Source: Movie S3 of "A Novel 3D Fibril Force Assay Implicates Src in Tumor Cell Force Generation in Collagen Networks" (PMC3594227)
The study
The authors made human MDA-MB-231 breast cancer cells that stably express GFP-tagged Src, either wild-type or a constitutively active mutant (Y527F). They compare the two in a fibrillar collagen gel lying on a soft gel with tracer beads, measuring force, migration and membrane protrusions.

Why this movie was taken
It is part of the basic description of where the tagged protein sits in living cells, in a simpler setting than the collagen gel. Cells of clone C2E8, expressing constitutively active GFP-Src, were cultured overnight on glass and filmed by widefield epifluorescence (60x/1.4 objective). Single panel, greyscale: brightness is GFP-Src; there is no other marker. The printed clock (min:s) runs from 0 to about 20 min over 241 frames, so about 5 s per frame; the caption says 5 min, which does not fit the clock. Printed scale bar 20 µm.

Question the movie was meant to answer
Where in the living cell is the active GFP-Src, and does its distribution or the cell edge change over 20 min?

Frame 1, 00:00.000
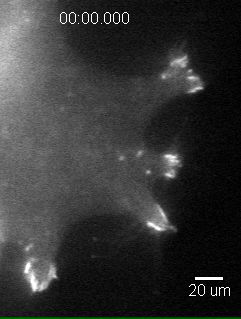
This is part of an MDA-MB-231 breast cancer cell spread on glass, seen only through its active GFP-Src. Src is a tyrosine kinase anchored to membranes by its myristoylated N-terminus. Normally, phosphorylated Y527 binds Src's own SH2 domain and helps hold the kinase closed. The Y527F mutation removes that lock, leaving the SH2 and SH3 domains free to bind partners. In other cells, open Src is recruited to integrin adhesions through FAK, and phosphorylation of FAK, paxillin and p130Cas there promotes adhesion turnover and Rac-driven protrusion. The movie asks whether this pool stays put or is remodelled along with the edge over 20 minutes.

At the start, GFP-Src is strongly concentrated at the tips of four protrusions, in short bars and streaks that look like focal adhesions, though no adhesion marker confirms this. In the lowest protrusion they line the rim like a cup, and a few smaller spots lie behind the tip of the middle one. The cell margin curves inward between tips, as expected if the cell is anchored there and contractile tension draws in the unattached edge. The diffuse signal, brightening toward the thicker cell body, is probably cytosolic and out-of-focus membrane Src; in widefield, thickness alone raises it. One frame cannot show whether any tip is advancing or retracting.

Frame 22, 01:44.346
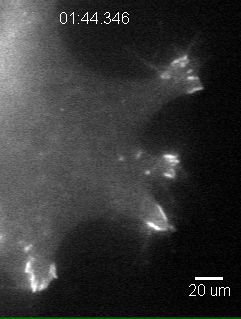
The cell holds its adhesion-like Src sites in place while the membrane around them moves much faster. In all four protrusions the bright bars stay put over these 104 seconds, including the cup of the lowest one and the spots behind the middle tip, and the curved margins between tips hardly shift. A steady bar does not mean the same molecules stay: in other cells, Src at adhesions exchanges with the cytosol within seconds to minutes, and only photobleaching could test that here.

Faint, thin processes extend from the uppermost protrusion and from the tip below the middle one, and they appear, vanish or change angle between views 15–20 seconds apart. They are probably filopodia or retraction fibres swaying free of the glass, made visible by myristoylated Src in their membrane; some disappearances may just be loss of focus. In the uppermost tip, the outer rim fades slightly, leaving more distinct bars, possibly early remodelling. No protrusion clearly advances or retracts.

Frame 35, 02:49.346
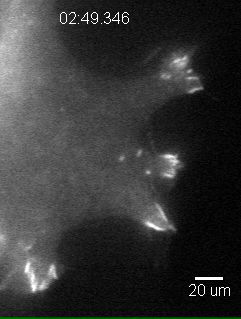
The cell keeps its main anchorage sites while individual Src clusters begin to change on their own schedules. Just behind the cup of the lowest protrusion, a compact Src spot dims progressively from about 02:00 and has lost half its contrast by 02:49, while the adjacent cup and the spots behind the middle tip stay bright. Bleaching or a general focus loss would not be so selective, so Src is probably leaving that site, although a local lift from the glass could also dim it. In other cells, Src–FAK signalling speeds adhesion disassembly; without an adhesion marker, Src loss cannot be told apart from loss of the whole adhesion.

In the middle tip, the bars become more continuous, with a slight outward point, perhaps local Src recruitment or a small protrusion. The outer part of the uppermost tip grows hazier, possibly membrane folding or lifting there. Thin processes around the tips still change between views 10–15 seconds apart, yet the curved margins barely move, so this membrane activity produces no clear net advance.

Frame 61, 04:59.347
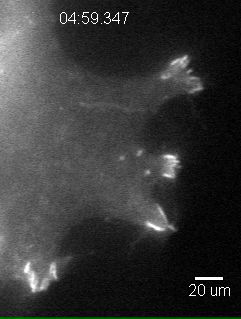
The cell swings a thin membrane process over its surface while its anchored tips stay put. At about 03:09, a thin GFP-Src line lies along the concave margin between the uppermost and middle protrusions. It broadens into a hazy patch just inside the margin by 04:14, probably as it lifts out of focus. From about 04:24 it is nearly straight and turns about an end that stays near the margin, while its free end sweeps roughly 30 µm across the cell by 04:59, by the printed scale. A flexible process tethered at the margin fits this better than a ruffle, which would travel inward as a front; widefield cannot show whether it lies above the cell. Myristoylated Src in its membrane is enough to make it visible, so the line need not mean local Src recruitment.

The process below the third tip also changes angle, passing through a faint sheet-like form. The fading spot behind the lowest cup is now nearly gone, supporting selective site loss. In the uppermost tip, a short bar between the outer bars also loses about a third of its opening brightness. Src there may be redistributing within an anchor that holds. The uppermost tip's haze and the middle tip's outward point have both receded, so the latter was not lasting protrusion. Still, no net edge advance.

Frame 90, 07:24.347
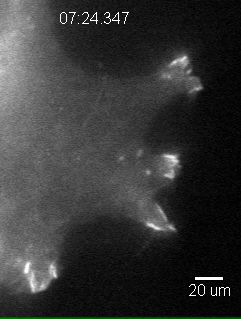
The cell withdraws an unanchored protrusion while its Src-rich sites change unevenly in place. The faint flap beside the lowest cup spreads at 05:24, shortens by 06:09 and is gone at 06:34. No bright Src cluster formed beneath it, so it probably never gained adhesions able to resist membrane tension and retrograde actin flow, although it may simply have lifted out of focus.

In the uppermost tip, the short bar between the outer bars has blurred into haze after losing about 40% of its opening brightness, and the inner bar dims a little, while the bar at the upper rim stays bright. One of the two inner spots behind the middle tip weakens by about a quarter, as does part of the lower cup by less; the other inner spot holds. Bleaching does not explain this, because the diffuse signal in the cell has not fallen. Src release or adhesion turnover at single sites is more likely, with local focus a possible contributor.

The long line over the cell was gone by 05:24. Faint lines later cross the upper margin, partly outside the cell at 05:29 and 06:34, as expected for flexible processes lying over the edge. Other processes swing or vanish within 25 seconds, yet all four tips hold position.

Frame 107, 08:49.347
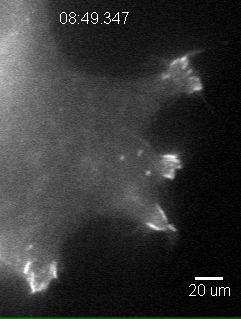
The cell builds a Src site behind the lowest cup while thin membrane beside it draws back. A hazy patch behind the cup at 07:39 gives way by 07:54 to a small spot that holds its place through 08:49, within about 2 µm of the site that emptied earlier. That stability suggests a new or refilled adhesion on the glass rather than a passing vesicle or fold, though without an adhesion marker this is only probable. On the side of the cup away from the other tips, the faint sheet recedes to a sharper margin, probably because it lacked firm anchorage, although lifting could look similar.

The uppermost tip sends a thin process outward from about 08:09, and by 08:49 its base is broader and brighter, perhaps a small membrane fold or early ruffle. The process below the third tip again swings and shortens. In the uppermost tip, the short bar that blurred does not return as a separate bar; instead the outer corner brightens as a small patch, perhaps Src redistributing within that anchor. The spots behind the middle tip persist, and the main anchors still hold.

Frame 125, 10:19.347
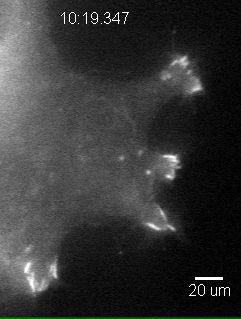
The cell keeps its main anchors and spreads a faint sheet again beside the lowest cup. The sheet fills the notch on the side away from the other tips unevenly, most clearly by 10:04–10:19. Actin polymerisation probably drives it, though settling into focus could look similar. No bright Src bars have formed beneath it, so the sheet may be as weakly attached as the one that withdrew.

The new Src site behind the cup persists and lengthens from a spot into an oblique streak by about 09:04. That is consistent with an adhesion elongating under actomyosin tension, but tension is not measured here. The free margin between the cell body and the uppermost tip is drawing inward, by about 3–4 µm since 07:24 on the printed scale, while the tip holds. Contractile tension on an unanchored edge would do this.

The uppermost tip's broadened base narrows by 09:34, so it was a passing fold. Near the middle tip's neck, a thin line swings and bends while its lower end stays near the neck, further supporting a flexible process tethered there. The third tip's long process reaches the concave margin at 09:34 and is gone by 09:49, without moving that margin.

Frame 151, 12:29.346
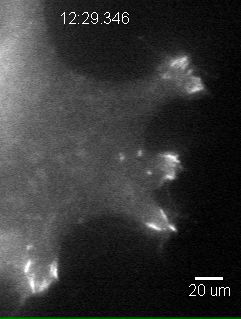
The cell still turns over weakly attached membrane around anchors that hold. Beside the lowest cup, the sheet that had refilled draws back again. From about 11:44 it runs past the cup's outer tip, and by 12:29 it is a narrow, tapered process. It still lacks bright Src bars, consistent with spreading that never matured into firm adhesion.

The Src site behind the cup persists as a small streak, now over four minutes old and slowly brightening, which favours a substrate-bound site that is still gaining Src. The three spots behind the middle tip also hold their places. The uppermost tip's outer corner is now a continuous bright patch where separate bars stood at the start.

The flexible line near the middle tip's neck lies farther toward the uppermost protrusion at 10:39 and 11:04, then is nearly lost, again without moving the margin. A new process hangs from the third tip from 11:44.

A faint GFP-Src dot wavers in the gap between the third tip and the cup until about 11:29. It then sweeps to the margin by 11:54, at roughly 1 µm per second on the printed scale, and afterwards slides along the margin toward the cup. That burst, with a brief streak beside the dot, suggests the end of a dim swinging process; a loose membrane fragment remains possible.

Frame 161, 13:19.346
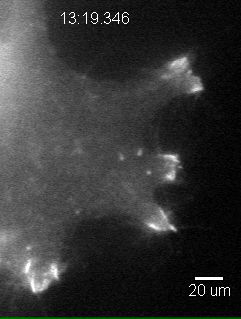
The cell moves its weak, unanchored membrane to the other side of the lowest cup while the adhesion-like sites stay put. The tapered remnant of the old sheet fades by about 13:04. As it does, a small flap appears on the side facing the other tips and persists to 13:19. Local actin polymerisation probably pushes it out, but it has no Src bars yet, so it may prove as short-lived as its predecessor. The neighbouring margin also blurs by 13:19, but so do bars in the uppermost tip, so focus may contribute.

The Src dot at the margin moves about 9 µm inward by 12:54, to lie just inside the cell outline, then about 7 µm sideways toward the cup, ending only about 6 µm from where it began. A faint line trails from it at 13:04, which favours the tip of a dim process lying over the cell, though membrane carried on the surface or taken up in a vesicle cannot be excluded.

The third tip's hanging process disappears and another points outward, while the spots behind the middle tip and the site behind the cup hold, the latter still brightening.

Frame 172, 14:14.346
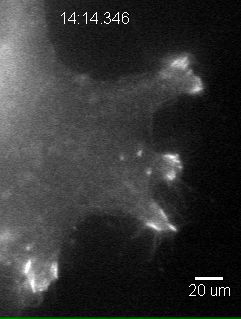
The cell withdraws the flap I saw forming beside the lowest cup, on the side facing the other tips, so this one proved as short-lived as the sheets on the opposite side. It narrows by 13:39, leaves a thin process at 13:49–13:54, probably a retraction fibre, and is gone by 14:04. The bar-like Src sites at the cup's edge stay and now border a sharp margin. This fits membrane being pulled back as far as its anchored rim, though adhesion strength is not measured.

The Src dot reverses, slipping back to the margin and then along it toward the cup, about 12 µm overall and faster again after 14:04. Uptake in a vesicle now looks less likely than a fragment on the cell surface or the tip of a dim, flexible process.

The third tip's hanging processes return and lengthen, and a thin line again bridges the concave margin above the middle tip. The site behind the cup and the middle tip's three spots hold.

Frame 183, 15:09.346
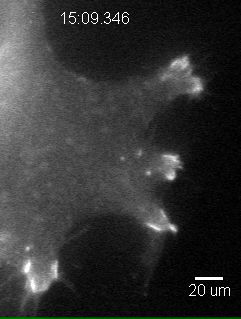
The cell extends a broad, faint veil of membrane from the third tip without moving the tip itself. At 14:34 several thin processes already hang there, some about 40 µm long by the printed scale. From 14:39 a hazy sheet appears among them, and by 14:49–15:09 it is a tapered veil of similar length. Actin-driven spreading would hardly cover that distance in 10–15 seconds, so existing processes and membrane more likely swung together or came into focus. No bright Src bars form within it, while the two strong bars at its base persist, consistent with a loose veil hung from an anchored rim.

At the lowest cup, the haze beyond its outer end clears to thin prongs by 15:09, probably retraction fibres, and another process projects from the side facing the third tip from 14:59.

The wandering Src dot is lost after 14:24. A thin line later lies along the same margin, which hints that the dot was a process tip, but continuity is not visible. The spots behind the middle tip still hold. The site behind the cup has climbed to nearly the brightness its predecessor had at the start, a gradual gain over seven minutes that suits progressive Src recruitment to a growing adhesion better than a spot coming into focus.

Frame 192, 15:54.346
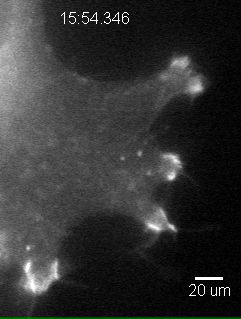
The cell folds away the veil hung from the third tip while the Src-rich rim holding it stays put. By 15:19–15:24 the veil has narrowed to a tapered process. It then swings toward the lowest cup by 15:29, is only a short haze at 15:39, and is bent by 15:54. A sweep this fast suggests a flexible membrane flap moving free of the glass, collapsing or leaving focus, rather than step-by-step actin disassembly, and the two bars at its base do not follow it.

Of the three spots behind the middle tip, the one nearest the tip fades from about 15:24 and loses over a third of its contrast by 15:54, while the next stays bright. That selective dimming suggests Src or the whole adhesion is leaving that site, though a brief local lift is possible. The middle tip's rim still holds, with a thin process pointing outward since 15:19.

Small flaps form and shrink at the uppermost tip's outer corner and on the cup's side facing the third tip. The side of the uppermost protrusion facing the middle tip now stands a few micrometres farther into the notch than before 15:00, with a thin line along it; the other margins between tips do not advance.

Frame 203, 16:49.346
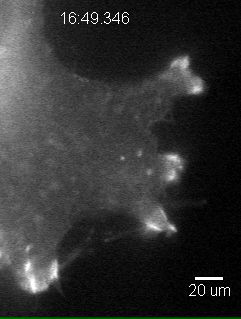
The cell now spreads much farther into the notch between the uppermost and middle protrusions. Haze enters it by 16:29 and wavy lines by 16:39. By 16:49 a faint sheet fills its upper part, about 10 µm beyond the edge seen before 15:00 by the printed scale. That is fast for steady actin-driven advance, so a ruffle or loose flap probably unfolded or settled into focus. It has no Src bars yet and may not last.

The third tip and the cup extend straight processes toward each other, and by 16:39 each process has its own bead at the end. The third tip's lengthens through 16:39, then swings toward the margin. The cup's processes appear by 16:29 and lengthen to 16:49. Filopodial growth is plausible, but reorientation into focus could contribute.

The spot nearest the middle tip reaches about half its earlier contrast near 16:00 and is clear again by 16:39, though still dimmer than before. That fits Src leaving and partly refilling the site, or a brief local lift. The main anchors hold.

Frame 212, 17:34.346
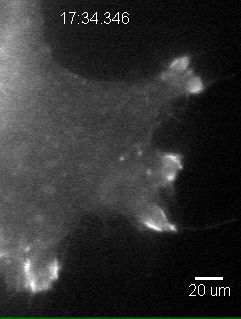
The cell takes back the processes that had bridged the gap between the third tip and the cup. The third tip's process swings up toward the margin and is gone by 16:59. The cup's processes lower, shorten and bend by 17:09, and are almost lost by 17:19; the bead seen at 16:59 lies at the end of a cup process. Such quick reorientation suggests swinging out of focus as well as retraction.

In the notch between the uppermost and middle protrusions, the faint sheet gains wavy lines by 17:04–17:09, then a ragged edge with thin spikes. Its outer limit beside the uppermost tip nevertheless stays about as far forward as at 16:49, so the sheet has folded or ruffled without withdrawing. It still has no Src bars beneath it.

A long process near the third tip swings through a wide angle, hanging outward at 17:19 and extending about 40 µm to the side at 17:34. The Src site behind the lowest cup begins to dim from about 17:15, losing roughly a quarter of its contrast by 17:34, while all four anchors hold.

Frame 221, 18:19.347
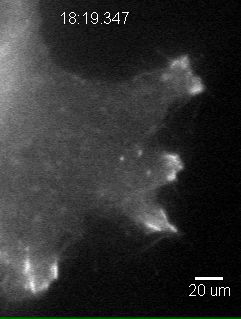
The cell appears to be dismantling a Src site it built earlier, while its main anchors hold. The spot behind the lowest cup, first clear at 07:54, keeps dimming through 17:49 and 17:59. By 18:19 it is a faint remnant with about half the contrast it had at 17:09, although the cup's arms beside it stay bright. That favours Src leaving the site, perhaps as the adhesion disassembles after about ten minutes; a local lift remains possible.

The sheet in the notch between the uppermost and middle protrusions stays forward but changes shape. Wavy lines cross it at 17:39–17:49, then merge into an oblique edge by 18:04–18:19, several micrometres beyond the old margin. No Src bars lie beneath it, so it is probably still a loosely attached fold. Faint membrane also spreads beside the cup, facing the third tip.

The third tip's 40 µm process leaves its outward position within 5 s, and by 18:19 a process points back beneath the tip. Swinging fits this better than disassembly. The three spots behind the middle tip persist.

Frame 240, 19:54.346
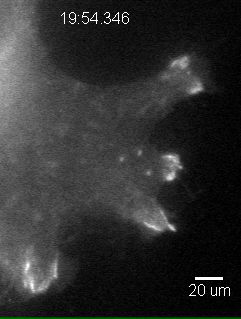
The cell ends the film with its four main anchors in place, but it has shifted the base of the uppermost protrusion. The free margin between the cell body and this tip draws in by about 4 µm in this interval, on the printed scale. On the opposite side, the folded membrane toward the middle tip breaks into spikes, then smooths to a concave edge by 19:09–19:24. Deep in the notch that edge falls back nearly to its old place, but beside the uppermost protrusion it remains about 5 µm ahead. So some membrane that arrived as a loose sheet has stayed for over three minutes, still without Src bars. Tension on the unanchored upper edge would explain the retreat, though rounding of the cell body could too.

The uppermost tip sends a process outward: a short spike at 18:49, close to 40 µm long by 19:24, and gone by 19:54, probably partly by swinging through focus. A faint veil then surrounds this tip, and another spreads beside the cup from 19:39.

The site behind the cup does not return as a compact spot, strengthening the case for Src loss there. At the foot of the cup, a second short Src bar stands out beside the old one from about 18:39, probably a site that formed or became uncovered. The three spots behind the middle tip persist.

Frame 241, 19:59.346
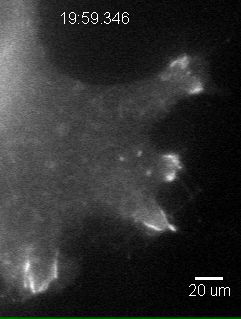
The cell does not visibly reorganise in these last 5 seconds. The bars at all four tips, the cup and the three spots behind the middle tip hold their places, and the spot behind the cup stays absent. The faint veil beside the cup, facing the third tip, remains without Src bars. Between the middle and third tips, a very faint, thin process seems to change its curve, like the earlier swinging processes.

This stability over one frame fits adhesion-like sites that last for minutes beside membrane that moves within seconds, though Src molecules may still exchange within a steady bar.

Two cautions apply to my earlier notes: GFP shows where the Y527F protein is, not how active it is at each site, and the printed bar makes this cell look unusually large, so the lengths and my arguments from speed are less certain than I implied.

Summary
In this MDA-MB-231 cell, Y527F GFP-Src marks two systems with different timescales: long-lived, adhesion-like sites and restless membrane around them. The clusters at four protrusion tips, and three spots behind the middle tip, keep their places to within about 1 µm from 00:00 to 19:59, which suggests attachment to the glass. Their make-up changes more. In the uppermost tip, separate bars blur and give way to a patch at the outer corner between about 04:59 and 12:29. A spot behind the lowest cup fades from about 02:00, reappears in nearly the same place by 07:54, brightens slowly to near its opening level by 15:09, and fades again from about 17:15. Most sheets, flaps and thin processes spread, swing and withdraw within seconds to minutes (06:34, 14:04, 15:54), without Src bars forming beneath them.

The cell body also shifts between its fixed tips. The free margin between the body and the uppermost tip draws inward, mainly between 07:24 and 12:29 and again in the last 75 seconds. It moves roughly 10–15 µm near the body and 7 µm at the bottom of the curve, by the printed scale. On the other side of the same protrusion, membrane that spread from about 15:00–16:49 leaves the edge about 5 µm forward at the end. Contractile tension on an unanchored edge could explain the retreat; in other cells, integrin–Src/FAK signalling represses RhoA–myosin contractility (PMC4728310), so the direction of any Src effect here is open.

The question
The movie answers the question partly. GFP-Src is concentrated in bars at protrusion tips and in a few spots behind them, over a diffuse signal that is probably cytosolic plus out-of-focus membrane (00:00, 07:24, 19:59). In U2OS cells, Y527F Src concentrates at vinculin- or paxillin-marked focal adhesions (PMC10361714, PMC4683442), which makes that identity likely here. There its adhesion pool recovers from photobleaching with a half-time of about 3.5 s (PMC4683442), so a bar that lasts 20 minutes probably holds constantly changing molecules. The main distribution persists, while smaller sites and bar shapes change. The edge changes often through transient membrane, with slow retreat of the upper margin, a modest advance beside the uppermost protrusion, and no advance of the tips.

The movie does not show whether these sites are focal adhesions, how active Src is at each, or whether Y527F causes the behaviour: it has no adhesion marker, activity reporter or wild-type cell on glass. Widefield focus and the doubtful scale limit measurements. Bleaching is not a major problem early on, since the diffuse signal stays level for the first 13 minutes; it falls by about 15% later, and bleaching, focus or cell shape could each cause that.

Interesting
1. The base of the uppermost protrusion shifts toward the middle tip between fixed anchors, its upper margin retreating and its lower margin ending farther forward. Myosin tension could pull the upper edge, or the cell body could be rounding. I am fairly sure of the movement, not the cause. Kymographs with and without blebbistatin, plus traction measurements, would test this.

2. The site behind the cup empties and refills in nearly the same place: about half its contrast goes in 50 seconds, and recovery takes over seven minutes. Src may cycle through a persistent adhesion, or a new adhesion may form there. I am fairly sure of the signal change; a focus shift would hardly be so local or so gradual. Filming GFP-Src with tagged paxillin in TIRF would separate these.

3. In the uppermost tip, one short bar loses about 40% of its brightness by 07:24 while the neighbouring corner brightens by more than half between 07:24 and 15:54. Adhesions may be merging or exchanging Src, or membrane may fold over the corner. My confidence in the change is good, in the cause low. Tagged paxillin in TIRF would show whether the adhesions themselves merge; photobleaching would show how Src exchanges within them.

